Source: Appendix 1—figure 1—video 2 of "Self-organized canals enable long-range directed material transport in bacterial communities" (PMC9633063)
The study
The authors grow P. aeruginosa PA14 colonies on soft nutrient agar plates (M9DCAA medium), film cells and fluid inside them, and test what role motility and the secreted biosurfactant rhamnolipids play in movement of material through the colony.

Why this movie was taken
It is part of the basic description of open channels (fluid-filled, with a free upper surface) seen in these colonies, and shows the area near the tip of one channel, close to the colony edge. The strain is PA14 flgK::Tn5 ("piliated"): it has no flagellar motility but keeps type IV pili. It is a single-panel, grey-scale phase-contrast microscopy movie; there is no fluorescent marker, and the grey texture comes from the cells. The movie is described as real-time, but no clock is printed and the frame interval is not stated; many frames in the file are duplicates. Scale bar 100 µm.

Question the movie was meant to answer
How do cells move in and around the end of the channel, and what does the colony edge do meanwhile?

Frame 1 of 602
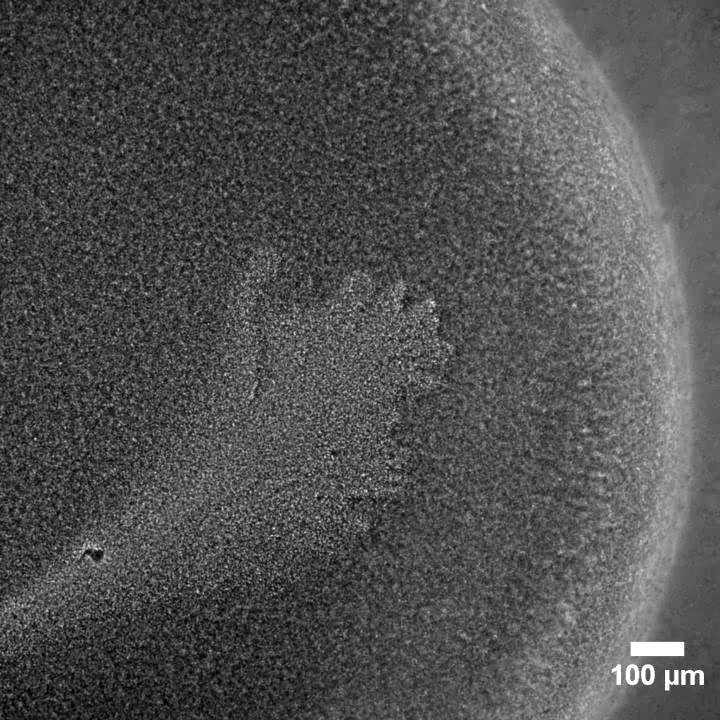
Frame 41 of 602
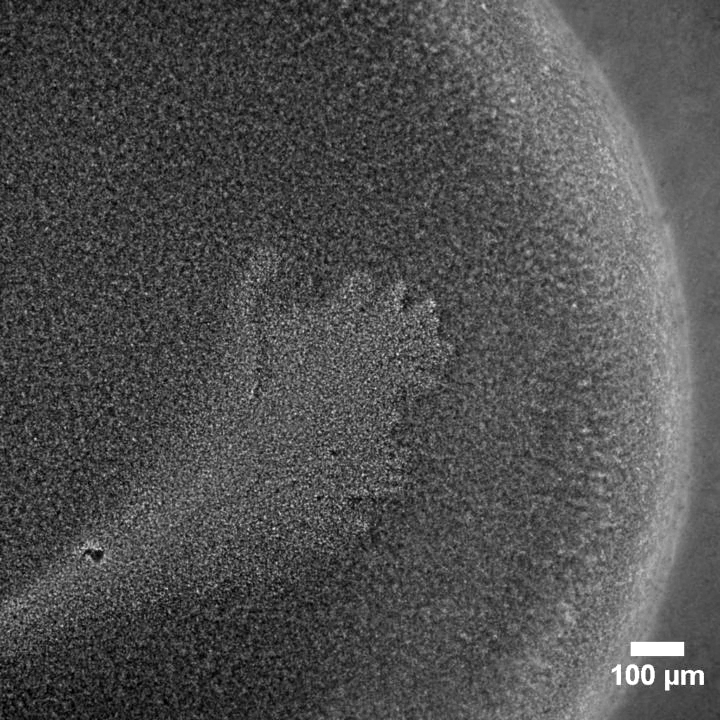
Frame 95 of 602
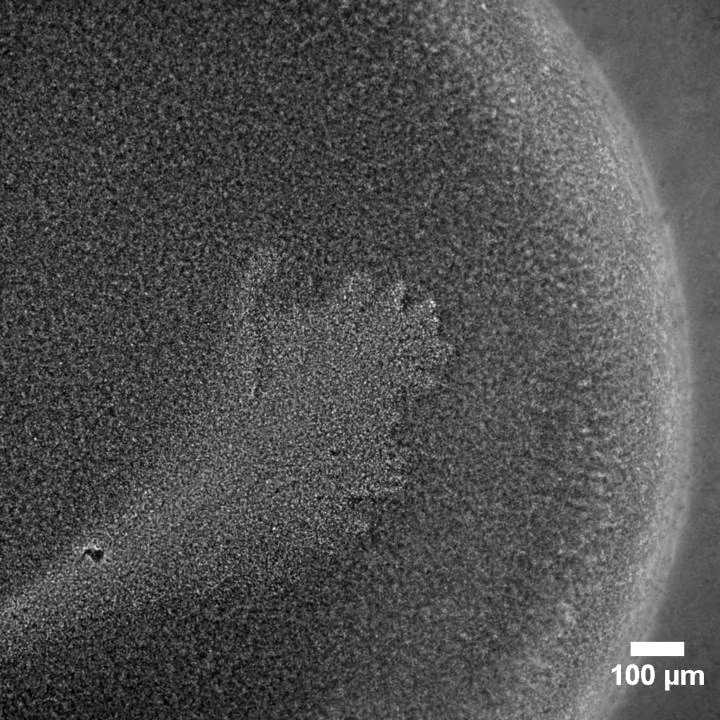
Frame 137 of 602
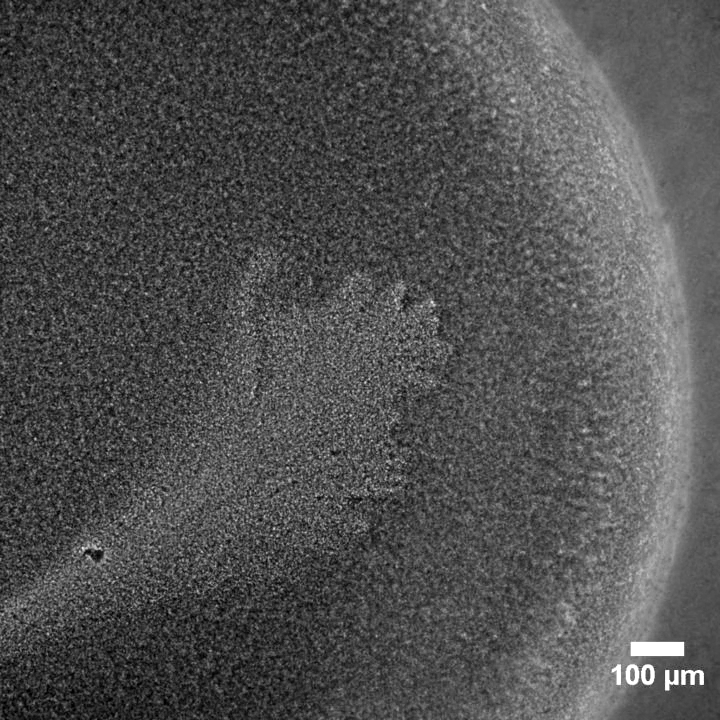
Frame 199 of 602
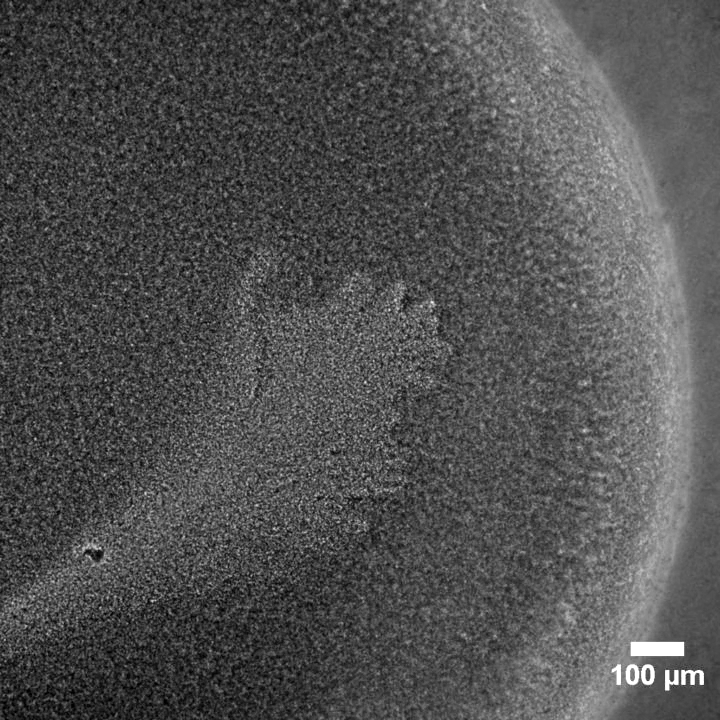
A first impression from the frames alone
The channel end is fingered only on its edge-facing side, with a fairly regular lobe size that holds still. Seen: the rim facing the margin is scalloped into rounded lobes a few tens of micrometres across (rough estimate from the scale bar). The lobes look broader at the tip and finer on the outer flank. Apart from the cleft and side arm, the interior-facing flank and the stem walls are smooth or diffuse. The lobes keep their outline although cells stream into them throughout. Inference: this looks like a fingering instability, either surfactant-driven (Marangoni) spreading of a thin stream over a wet packed layer or a low-viscosity suspension invading a more viscous population. The pattern may be arrested or growing too slowly to see. A fingered front fed by flow but not advancing is not explained by the background.

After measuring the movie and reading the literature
Some bacterial canals end in a fingered front
Where one fluid canal inside a bacterial colony runs out, its downstream edge is cut into about nine finger-like lobes that barely change during this short clip, and a second colony shows a similar fingered end in 13 of 13 pictures, redrawn every five minutes as the colony advances.

What makes the fingers was not tested: no movie measures height, viscosity or surfactant at the canal end, and flow was never switched off at a many-fingered one.

What is seen is this. An open canal carries cells outward and widens into a fan near the colony margin. A map of flicker sharpens the faint fan. In this one canal its downstream rim has nine lobes about 90 µm apart, and is four times rougher than either smooth wall; one side arm on the interior side is the exception. Cells flow into the lobes throughout at a steady speed, 5-8 times slower than in the stem.

Several measurements went against the first reading. Lobe spacing is no more regular than a random curve of similar roughness. Lobes are not finer on the flank. 'Holds still' is approximate: without image drift, all eight tested tips shift inward and the rim moves about 3 µm, which may be real or a compression effect.

Three of five other movies opened show a canal end. In Appendix 1-figure 1-video 3 the head is fingered in 13 of 13 five-minute pictures and redrawn between them while the colony edge advances about 2.4 mm/h. That argues strongly against agar roughness in that colony. In Video 2 there are only three or four branches; they retract one by one over about half an hour as flow fades. This links branches to flow, but the surfactant acts on the whole colony branch, so it does not show that flow keeps many lobes open. Figure 5-video 2 is unclear. Two printed ends do not fit a general rule: an oval head at 20 h and a tapering vesicle trail near a tip. Fingering is therefore common in two colonies, not shown to be usual.

The simplest account is that mobile fluid pushing into a dense cell layer gives an unstable front where it meets the boundary head-on. Surface tension gradients, a contrast in mobility, or a relic of earlier expansion remain open.

The authors print this fan, and state that flow vanishes into the dense layer while the edge has stopped. In the passages I read they call only whole-colony branching a fingering instability. The nearest literature I opened treats fingering at the outer edge of swarms. What remains as new is modest: the measured lobes and their remodelling. Time-lapse of a many-lobed end with flow stopped and restarted would decide whether flow maintains it.

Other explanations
1. Agar roughness or clumps set the lobes. Against: in 13 of 13 pictures over 60 min video 3 keeps a fingered head while crossing about 2 mm of fresh agar and redraws it. For: static dark specks and clefts sit at some lobe roots here, so pinning of single lobes is possible. About 15% as main cause in the main movie.
2. Relic: formed while the colony expanded and now merely perfused. For: edge has ceased expansion (legend), outline nearly static. Against: only the indirect Video 2 result. About 30%, compatible with an earlier fingering instability.
3. Slow retraction under imaging, for example by drying (paper: flow is humidity-sensitive). For: inward drift about 3 µm, area -3.2%. Against: flow speed does not fall. Cannot tell.
4. Repeated canal splitting and merging, which the paper reports, rather than a front instability. Video 3 shows splits and long islands. Not separable here: tip splitting is also how fingering proceeds.
5. Optical or compression artefact creating the lobes. Against: visible in raw frames, mean and s.d. map, and in another set-up. Under 3%.

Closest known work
Nearest: PMC9633063 (source, opened): the same canals and the same fingered ends in print, with Marangoni drive tested; left as new are the count, spacing, rim/wall contrast and five-minute remodelling of the lobes. PMC10540860 (opened by passages): review likening P. aeruginosa tendrils to Hele-Shaw viscous fingering and describing Marangoni amplification of boundary perturbations; same physics, but at the outer swarm edge. PMC10327653 (opened by passages): Marangoni and pressure-driven models of tendrils; outer edge. PMC4613199 (opened by passages): flow near a B. subtilis swarm edge; no fingered canal end in passages read. PMC12632270 (opened by passages): osmotic spreading without propulsion; no fingered canal end in passages read. PMC6728344, PMC10822875, PMC6491038 listed only, not opened. Seven searches returned no report on fingering at an internal canal end.

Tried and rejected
Raw-frame PIV gave zeros. Regular lobe size tested against a random-phase null and not supported. Automatic tip tracking in video 3 only returned my clipping limit, so only edge positions are used. Static-contrast edge measure unusable. Inward rim drift too small to claim as real retraction. My earlier statement that the lobes are flow-maintained outlets is withdrawn: Video 2 tests only a few branches under a treatment of the whole colony branch. Clip duration is unknown, so speeds are in pixels per kept frame.

